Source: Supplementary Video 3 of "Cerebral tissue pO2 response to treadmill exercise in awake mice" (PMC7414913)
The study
The authors use two-photon microscopy and Doppler optical coherence tomography to measure blood flow and tissue oxygen in the cortex of awake, head-fixed male C57BL/6 mice, at rest and running on a motorised treadmill at 5, 10 or 15 m/min.

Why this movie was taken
It is one of four example recordings (Videos 3-6) of capillary line scans at the fastest speed, 15 m/min. Imaging is through a thinned-skull window over the left barrel cortex. Plasma is labelled with injected FITC-dextran and appears bright; red blood cells are unlabelled and appear as dark shadows or streaks. Each frame is a space-time image, not a picture of tissue: a line about 20 µm long was scanned repeatedly at 800 lines per second, and 250 ms segments (200 lines) make one image. The long vertical axis is probably time and the short one position. The slanted streaks suggest a scan along the capillary rather than across it, but no label confirms this. No clock or scale bar; playback interval not stated.

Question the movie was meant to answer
How steady is the line-scan signal from a capillary while the mouse runs, and can red cell movement be measured from it?

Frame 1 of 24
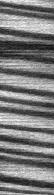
The system is a single capillary in the barrel cortex of an awake, running mouse, where red blood cells deliver oxygen to the surrounding neurons and glia. Mouse capillaries are generally about as narrow as a red cell, so cells travel in near single file, deformed by the wall and separated by plasma. Their speed and number per second set much of the local oxygen supply. Pericytes, upstream arterioles, blood pressure and heart rate all affect that flow, and running can change several of these at once. The recording tests whether it can be measured while locomotion also shakes the brain.

Here the capillary is well perfused. About fifteen unlabelled cells exclude the FITC-dextran as dark slanted streaks, or roughly 60 cells per second if the segment lasts 250 ms. Each crosses the line in about 7–10 ms, which suggests 2–3 mm/s if the scan runs along 20 µm of vessel. Nearly parallel streaks mean that speed and direction stay steady, while the uneven plasma gaps show cells arriving irregularly, some almost paired. In one early stretch the streaks darken, flatten and merge, with banding across the whole line; this could be a tight cluster of cells, but brief tissue motion probably contributes. Flow resumes its pattern at once, so no stall is evident.

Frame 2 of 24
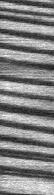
The capillary keeps its flow through the running bout, and its red cells now arrive more evenly. About 14 cells cross in this segment against about 15 before, each taking roughly 7.5–11 ms, so neither average speed nor cell flux has clearly changed. After three closely spaced cells, most follow at about 18–24 ms intervals, or very roughly 40–60 µm apart at the speed estimated earlier. In simulated cortical networks uneven spacing arises largely where cells divide unequally at branches (PMC6750893), which is probably part of the cause here. Speed is not constant either: transits lengthen to nearly 11 ms about two-thirds of the way through, then shorten to 7.5–8 ms within some 50 ms.

The dense, flattened cluster is absent, so that disturbance was brief. One plasma gap is greyer than its neighbours, perhaps from a slight shift of focus or a poorly resolved cell, and one late streak looks split, possibly two cells almost touching. Neither interrupts flow.

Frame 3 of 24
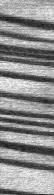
The red cells keep flowing, but their spacing becomes uneven again. Three cells cross almost touching, about 7–8 ms apart, and another three follow as a looser group at 10–12 ms. Near the end, a cell-poor stretch lasts nearly 40 ms, perhaps 80–100 µm of plasma at the earlier speed estimate. The total falls only to about 12 or 13 cells, too small a drop to call a change in flux from one segment. The streaks stay slanted on both sides of the long gap, so this is a gap between cells rather than a stall, and it fits the idea of uneven splitting at upstream branches.

Transit times range from about 12 ms for the first cell to 7.5–8.5 ms for the looser group, and lengthen again to about 10.5 ms in the last two cells. Neighbours change together, so speed really varies and reading error cannot explain it. Arterial pulsation reaching the capillary could cause this; tissue moving along the vessel with each stride is another possibility. Individual cells remain traceable.

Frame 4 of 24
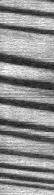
The red cells arrive sparsely at first, then bunch together: intervals of about 22–42 ms early on shorten to 9–18 ms among the last few, including a close trio. About 11 new cells enter. A partial streak at the start could be the last cell of the previous segment finishing its crossing, but a single match cannot show that the two segments join. Counts have drifted down from about 15, so flux may be easing, but four short samples with such clustered arrivals cannot establish that.

Speed also varies in order. The first two cells cross in about 9 ms, a broad early streak takes about 12 ms, the next two 9–10 ms, two more 10–11 ms, and the late, thinner ones about 8–9 ms. A slower cell shadows each point for longer, so the thickness supports real slowing relative to the scan line, although two touching cells could also broaden it. Pulsatile flow and stride-related tissue motion both remain possible. No streak reverses or goes level, so perfusion continues.

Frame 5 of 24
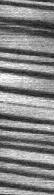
The capillary's cell supply has recovered: about 14 clear red cells cross, against about 11 before, so the suspected decline now looks like sampling of clustered arrivals. Two cells nearly touch early on in a dark, blurred stretch, and intervals then run roughly 9–27 ms without a long cell-poor stretch. Most cross in 7–9 ms, but the last three slow together to 10–10.5 ms, so speed is still varying while its average has not clearly changed.

One thin, faint streak runs parallel to its neighbours, so its source travels with the flow. It could be a platelet, which also excludes the dye, or a red cell seen edge-on or off-centre.

Absolute speed needs caution. Most shadows last about 8 ms at any point, nearly a full transit, which at 2–3 mm/s implies cells about 18 µm long, some three times the 6 µm assumed for mouse red cells in similar work (PMC6636997). Unresolved pairs or blur may contribute, but the true speed may be well below 2 mm/s. A partial streak at the start has no matching entry at the end of the last segment, so continuity between segments cannot be assumed.

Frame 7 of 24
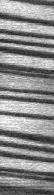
The capillary still carries about 15 red cells per segment, but their speed relative to the scan line now rises and falls in an ordered way. The first complete cell takes about 10 ms to cross, those near mid-segment 6–7 ms, a group of three 9–11 ms, and the last few about 7.5 ms. Neighbouring cells change together, so reading error is a weak explanation.

Slow phases recur very roughly every 100–150 ms. Heart-related fluctuations in awake head-fixed mice run at 7–13 Hz (PMC6893036), one per 77–143 ms, so arterial pulsation is a candidate, but gait could fit too. Sliding of the tissue along the line is a weaker cause: to imitate such swings the vessel would have to move back and forth by more than half the scanned length. In companion scans across capillaries at the same treadmill speed, vessels shift sideways by only about a quarter to half of their own width. The plasma greys during the fast phases, and the final cells merge into a flattened, banded cluster like the first segment's, so some shift of the vessel out of the line is likely; a pressure pulse could both move it and speed flow. No cell reverses or stalls.

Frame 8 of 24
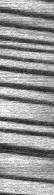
The capillary's speed swings become smaller than in the last segment but do not disappear. The first two red cells take about 10 ms to cross, the next few quicken to 7.5–8 ms, one slows to about 9 ms near mid-segment, and a following pair quickens to 7–7.5 ms before a broad streak takes nearly 9 ms. The slow phases are therefore roughly 100 and then 60 ms apart, too uneven in this short sample to say whether heartbeat or stride sets them. The flattened, merged cluster is gone, so the capillary was not left blocked or slowed.

About 12 or 13 cells enter, within the earlier range. Arrivals are fairly regular at first, about 10–21 ms apart, then sparser, with one gap near 37 ms. Just before that gap, a broad streak keeps nearly the usual slope and has a faint lighter seam. Slowing cannot explain its width, so it is probably two cells nearly touching, which would make simple streak counts underestimate flux.

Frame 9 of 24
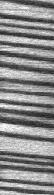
The capillary now carries its densest train of red cells so far: about 17 enter, against 12 or 13 in the last segment, or close to 70 per second. Average transit shortens only slightly, from about 8.2 to 7.7 ms, so the extra flux comes mainly from closer packing, with many intervals at 10–15 ms and the longest gap only about 25 ms. More cells per length of vessel at similar speed would raise local oxygen delivery, probably because upstream branches happened to send more cells this way. One segment with clustered arrivals cannot show a sustained response to running.

Speed also swings: two neighbouring cells slow to nearly 10 ms, the next ones cross in about 6.5–7.5 ms, a second slowing reaches about 9 ms some 80 ms after the first, and the late cells cross in 6.5–8 ms. That interval could suit a heartbeat, but two slow phases do not make a beat. A late trio, 7–11 ms apart, stays separated by thin plasma gaps, so even closely packed cells can be counted here.

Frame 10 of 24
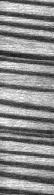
The dense train of red cells continues, with about 16 or 17 crossing and no gap beyond about 26 ms, so the high flux has lasted into a second segment. Their speed relative to the line rises and falls rhythmically. Successive cells slow until one takes nearly 10 ms, then the next take 7–8 ms. The pattern repeats with a slow cell near 10 ms at mid-segment and another late on, the second slowing giving way to cells that cross in about 6–7 ms.

The slow cells come about 80–100 ms apart, within the 7–13 Hz heart-related range of awake head-fixed mice (PMC6893036), and the quick acceleration after mid-segment followed by slower decline resembles an arterial pulse. Footfalls at this speed could recur at a similar interval, and one closely spaced pair darkens and flattens during a fast phase, so movement of the vessel may contribute there. No cell stalls or reverses.

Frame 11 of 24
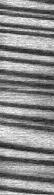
The capillary keeps its high red cell flux for a third segment: about 16 cells enter and the longest gap is still only about 27 ms. Two early pairs, each about 6–8 ms apart, stay separated by plasma and can be counted singly.

The speed rhythm persists, shallow at first and then deep. Early cells cross in about 7 ms, the next two in just over 8 ms, then several again in about 6.5–7 ms, before two clearly slow cells at about 9 ms and a quick one near 6 ms. The slow phases are about 100 ms apart, which broadly continues the previous 80–100 ms rhythm and mildly supports arterial pulsation, although the first slowing is small. The plasma greys around the mid-segment fast cells, so vessel movement probably accompanies that phase; footfalls remain a possible source. Flow never stalls.

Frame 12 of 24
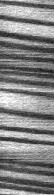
The red cells keep arriving at high flux, about 16 in this segment with no gap much beyond 29 ms, while the speed rhythm returns more clearly than before. After a first cell that crosses in about 7 ms, the next three take 9–10 ms and the following cluster 6.5–7 ms. Two cells near 9 ms then give way to two just under 7 ms, and the last few slow again to 9–10 ms. Because neighbouring cells change together, reading error is unlikely; slow phases recur about every 80–100 ms.

That interval still suits a heartbeat. The plasma also dims twice, about 115 ms apart, each time as flow is fast, with banding across the whole line. Passing cells would leave slanted shadows, so the vessel probably shifts relative to the focus. Either footfalls or pulsatile brain movement could drive this, and a pressure pulse could produce both the speeding and the shift. Flow never reverses or stalls, but the fast cluster is hard to count cell by cell.

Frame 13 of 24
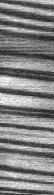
The capillary keeps its high red cell supply, and its speed rhythm continues. Early cells take about 10–12 ms to cross. Successive cells then speed up to about 7.5–8 ms, ease back to about 9 ms, accelerate to about 6 ms past mid-segment, slow again to about 9 ms and finally quicken. The slow phases lie roughly 85 and 110 ms apart, so the heartbeat-like interval persists with some jitter; the middle slowing is the shallowest and easiest to overlook. Footfalls could still match it.

The plasma greys with banding as cells accelerate early on, so vessel movement probably contributes there. Two mid-segment streaks keep a thin lighter seam throughout, probably close cell pairs. Counting both cells in each gives about 16 and no drop in flux; perfusion never stalls.

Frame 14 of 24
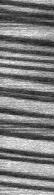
The capillary keeps its high red cell flux, with about 16 or 17 cells if two broad streaks with lighter seams are counted as close pairs. Its speed swings are smaller than in the last segment: most cells take 6.5–8.5 ms, and the slowest just over 9 ms. An early merged cluster is too blurred and level to time reliably; cells then take about 7–8 ms, quicken to near 6.5 ms, and ease back to about 9 ms past mid-segment.

Soon after that, one streak shortens to about 6 ms between neighbours near 9 ms, with greyer, level-banded plasma beside it. Blood speed probably does not change that far and back within some 30 ms, so brief shift of the vessel under the line is the likelier cause. The early cluster may be similar. Later cells take 7.5–8.5 ms, with a mild slowing some 80 ms after the clear one, so the timing neither breaks the heartbeat-like rhythm nor adds much to it. Perfusion continues and cells become countable again quickly.

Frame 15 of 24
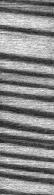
The capillary's red cell supply eases after several dense segments. About 14 cells enter, counting one broad, seamed streak as a close pair, and one plasma-rich gap reaches about 36 ms, longer than any since the dense run began. The cells on either side of that gap stay slanted, so it is a gap between cells, not a stall. Average transit lengthens from about 7.6 to 8.9 ms, so lower speed as well as the gap probably reduces delivery. One segment cannot show a lasting decline.

One deep slow phase dominates. Cells take 8–9 ms through the first half, two neighbours past mid-segment slow to 11–12 ms, the next recover to 8.5–9 ms, and the last complete one takes about 9.5 ms. The weaker slowings before and after lie roughly 110 and 75 ms from the deep one, compatible with a heartbeat or footfalls but too faint to prove a beat. With little banding outside the start, vessel movement is less obvious here, and nearly every cell can be counted.

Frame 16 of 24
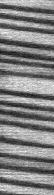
The capillary's red cell supply recovers: about 15 or 16 cells enter, against 14 in the last segment, and the longest cell-poor gap shortens from about 36 to 25 ms. Average transit is almost unchanged at about 8.8 ms, so the small rise in flux comes from closer spacing rather than faster flow. The easing seen last time was therefore probably partly another chance gap in an uneven cell train.

Speed still swings. Early cells slow from just under 8 to about 9.5 ms, a paler one crosses in about 6.5 ms, then successive cells slow from 8.5 to about 11 ms. Flow quickens to near 8.5 ms before a last complete cell takes about 9.5 ms. The two clear slow phases are a little over 100 ms apart, within a heartbeat's range, but the last slowing follows only about 70 ms later and rests on one cell. The plasma is greyer near both faster phases, so slight vessel movement may again contribute. No cell stalls, and nearly all are countable.

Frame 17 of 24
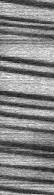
The capillary keeps flowing, but its red cell supply dips again. About 14 cells enter, against 15 or 16 before, because two cell-poor stretches of roughly 31–34 ms fall either side of a well-separated pair. Cells keep their usual slant around both, so uneven spacing, not a stall, lowers the count.

Transits shorten to about 6.5–8 ms early on, lengthen to about 9.5 ms in the well-separated pair, settle near 7.5–8 ms, lengthen again to about 9 ms some 100 ms later, drop to under 6 ms and end near 9.5 ms. The two mid-segment slow phases are a heartbeat-like interval apart, although the second falls in a dark, partly merged stretch.

After the early fast cells, two faint bands cross the whole line almost level. Passing cells would tilt, so brief vessel movement is likelier, and speed cannot be read during it.

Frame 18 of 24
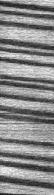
The capillary's red cell supply recovers again: about 15 cells cross and a sixteenth is just entering, against 14 before, so the last dip was probably uneven spacing too. A close pair, about 7–8 ms apart, stays divided by thin plasma, while the longest cell-poor gap is still about 31 ms.

For the first two-thirds most cells cross in about 7–8.5 ms, with one near 9 ms. The clearest speed change comes later: transit shortens to about 6.5 ms, then lengthens over the next three cells to about 8, 9 and 9 ms. Such ordered slowing is hard to blame on reading error and could be the falling part of an arterial pulse. Just before the fast cell, however, the plasma greys and nearly level bands cross the line, as in the last segment. The vessel therefore probably shifted briefly, perhaps from a footfall or from the pulse itself, and one clear swing cannot establish a beat. No cell stalls.

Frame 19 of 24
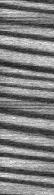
The capillary now receives its most evenly spaced red cells so far: about 14 cross and another is just entering, with intervals of only 12–22 ms and no close pair or long plasma gap. Flux stays within the earlier range, so upstream branches are probably feeding cells more uniformly rather than supplying more.

The speed rhythm returns in ordered form. Early cells quicken to about 7 ms, slow to about 10.5 ms over two neighbours, quicken again to about 7.5 ms, slow to 10–10.5 ms over three and then settle at 7.5–8.5 ms. The slow phases lie roughly 90–95 ms apart, an interval that suits a heartbeat.

Nearly level bands cross the plasma twice, about 110 ms apart. The first accompanies fast flow, but the second comes after the fastest cells, so vessel movement alone explains the swings less well. Footfalls remain possible, and no cell stalls.

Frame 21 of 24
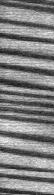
The capillary's flow now speeds up and slows down in its clearest rhythm yet. Early cells cross in about 8–10 ms and three mid-segment neighbours slow to nearly 10 ms. A train of four then crosses in about 6.5–8 ms, two cells slow again to about 10 ms, and the last full transits fall to about 7 ms. Whole groups change together, so this is not reading error.

The slow phases are roughly 85–95 ms apart, close to the interval in the last note. Level banding is faint, which favours real pulsation of blood speed over vessel shift. The interval, near 10.5–11.5 Hz, sits well within the 7–13 Hz heart-related range of awake head-fixed mice (PMC6893036). Alternating footfalls could also match: a stride lasts about 207 ms in mice walking at 34 cm/s (PMC1201165), though it is probably longer at this slower treadmill speed. The source stays open, with heartbeat somewhat favoured.

About 15 cells enter, with no gap beyond about 23 ms. The fast train arrives only 10–12 ms apart, so faster flow probably adds to its bunching; I had put uneven arrivals mainly down to upstream branching.

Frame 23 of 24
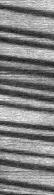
The capillary's red cells now travel a little slower on average, about 9.5 ms per crossing, while their speed keeps swinging. The first three cells take about 10–11 ms to cross, then transit shortens to 8.5–9 ms, lengthens to about 11 ms, falls to 7.5–8 ms and returns to 10–10.5 ms. Because the first slow phase is a plateau and the last is still under way at the end, the spacing can only be put at roughly 80–115 ms; it neither breaks nor firmly supports a heartbeat-like interval. Greyer plasma and faint level banding around the first speeding-up suggest slight vessel movement.

About 13 cells cross and another is entering, near the low end of the earlier range. In the intervening segment, a roughly 40 ms cell-poor gap was followed later by a broad dark train with a lighter seam and near-normal slope. This was probably two or more red cells almost touching; a white cell plugging the vessel would be expected to slow it. The train left no blockage, and cells are again separately countable.

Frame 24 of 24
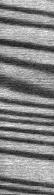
The capillary briefly slows more than at any earlier point shown, then recovers quickly. After cells that take about 9–10.5 ms to cross, one takes about 14 ms, and a broad shadow takes roughly 17–18 ms, near 1.1 mm/s by the earlier scale. That shadow's trailing edge crosses faster than its leading edge, so its source accelerates while crossing; the next cells take about 9, then 7–7.5 ms. Gradual decline and fast rise suit an arterial pulse, but this swing is unusually deep. The shadow's width needs no unusual cell: at its own speed it is about as long as the shadows of other red cells here, so one slowed red cell fits. A passing white cell could still have slowed the flow, but nothing marks one. Little banding here argues against vessel shift.

The fast train arrives 10–15 ms apart, again linking faster flow with bunching, before a 37 ms plasma gap. About 13 cells cross and another enters. The recording ends perfused and mostly countable, with heartbeat and stride still unseparated.

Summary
Red blood cells pass nearly single file through one barrel-cortex capillary in a running mouse, carrying oxygen to nearby neurons and glia. The line remained perfused in every segment shown, with no stall or reversal. The 24 segments total about 6 s, but partial streaks at their borders match no better than those of unrelated segments, so they cannot be treated as one unbroken record.

About 11–17 cells crossed per 250 ms, or roughly 45–70 per second. Flux was lowest in frame 4, stayed high through most of frames 9–14, then varied around 13–16 without a sustained trend. Uneven cell spacing, probably set partly at upstream branches, explains much of the variation within segments. Between segments, count also followed speed (correlation about 0.67).

Most transits lasted 7–10 ms (median about 8.3), or 2–2.8 mm/s if the scan followed 20 µm of vessel. Speed swung throughout, with slow phases mostly 75–115 ms apart and an average period near 95 ms. The deepest slowing came about 100 ms into frame 24, and flow recovered within tens of milliseconds.

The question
The movie answers it largely. The signal is steady enough to follow red cells while the mouse runs: contrast persists, streaks keep one direction, and most cells are separable (frames 8, 17, 19). Brief greying, level banding or merged streaks, probably from vessel movement, spoil short stretches (1, 7, 12, 14), but countable streaks soon return. This scan sees sideways movement only as dimming; in the companion scans across capillaries, vessels shifted by about a quarter to half of their own width within a segment but stayed on the line.

Flux is therefore measurable, with undercounting where cells touch. Relative speed is also measurable: a typical transit spans only 6–8 scan lines, but fitting a whole streak resolves fractions of a line, except where level bands cross. Absolute speed is less secure. The slanted streaks, unlike the blobs of the companion cross-scans, show that the line ran along the vessel, but shadow widths then imply cells about 18 µm long, so 2–2.8 mm/s is probably too high. Without a resting recording, the movie cannot show what running changed.

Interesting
1. Cell speed swings at about 10 Hz, with neighbouring cells changing together. The rhythm exceeds what shuffled cells give, is strongest in segments with least banding, and appears at nearly the same rate in a companion longitudinal scan. I am confident the swings are real flow: sliding tissue would have to move several times farther than the companion vessels did. Arterial pulsation is the likeliest driver, since heart-related fluctuations in awake mice run at 7–13 Hz (PMC6893036), but stride-driven pressure changes could fit. The plasma tends to dim as cells speed up (18 of 24 segments), so one driver may move both blood and vessel. Simultaneous ECG, paw tracking and imaging of a fixed tissue marker would separate these.

2. Higher flux in frames 9–14 came largely with faster flow: against frames 1–8, cell count rose about 19% and speed about 13%, while cells per vessel length rose only about 6%. The single jump from frame 8 to 9, in contrast, was mainly closer packing. Capillary oxygen supply may therefore vary through both density and speed. I am fairly sure of the trend, less of its cause. Scanning the upstream branch and both daughters, with a phosphorescent oxygen probe, would test it.

3. A broad, curved shadow accompanies the slowing in frame 24. Its length at its own speed matches the other red cells, so a briefly slowed red cell explains it. What slowed it, an unusually deep pulse or an unseen white cell nearby, is unknown; leukocyte labelling with rhodamine 6G or anti-CD45 would test the latter.

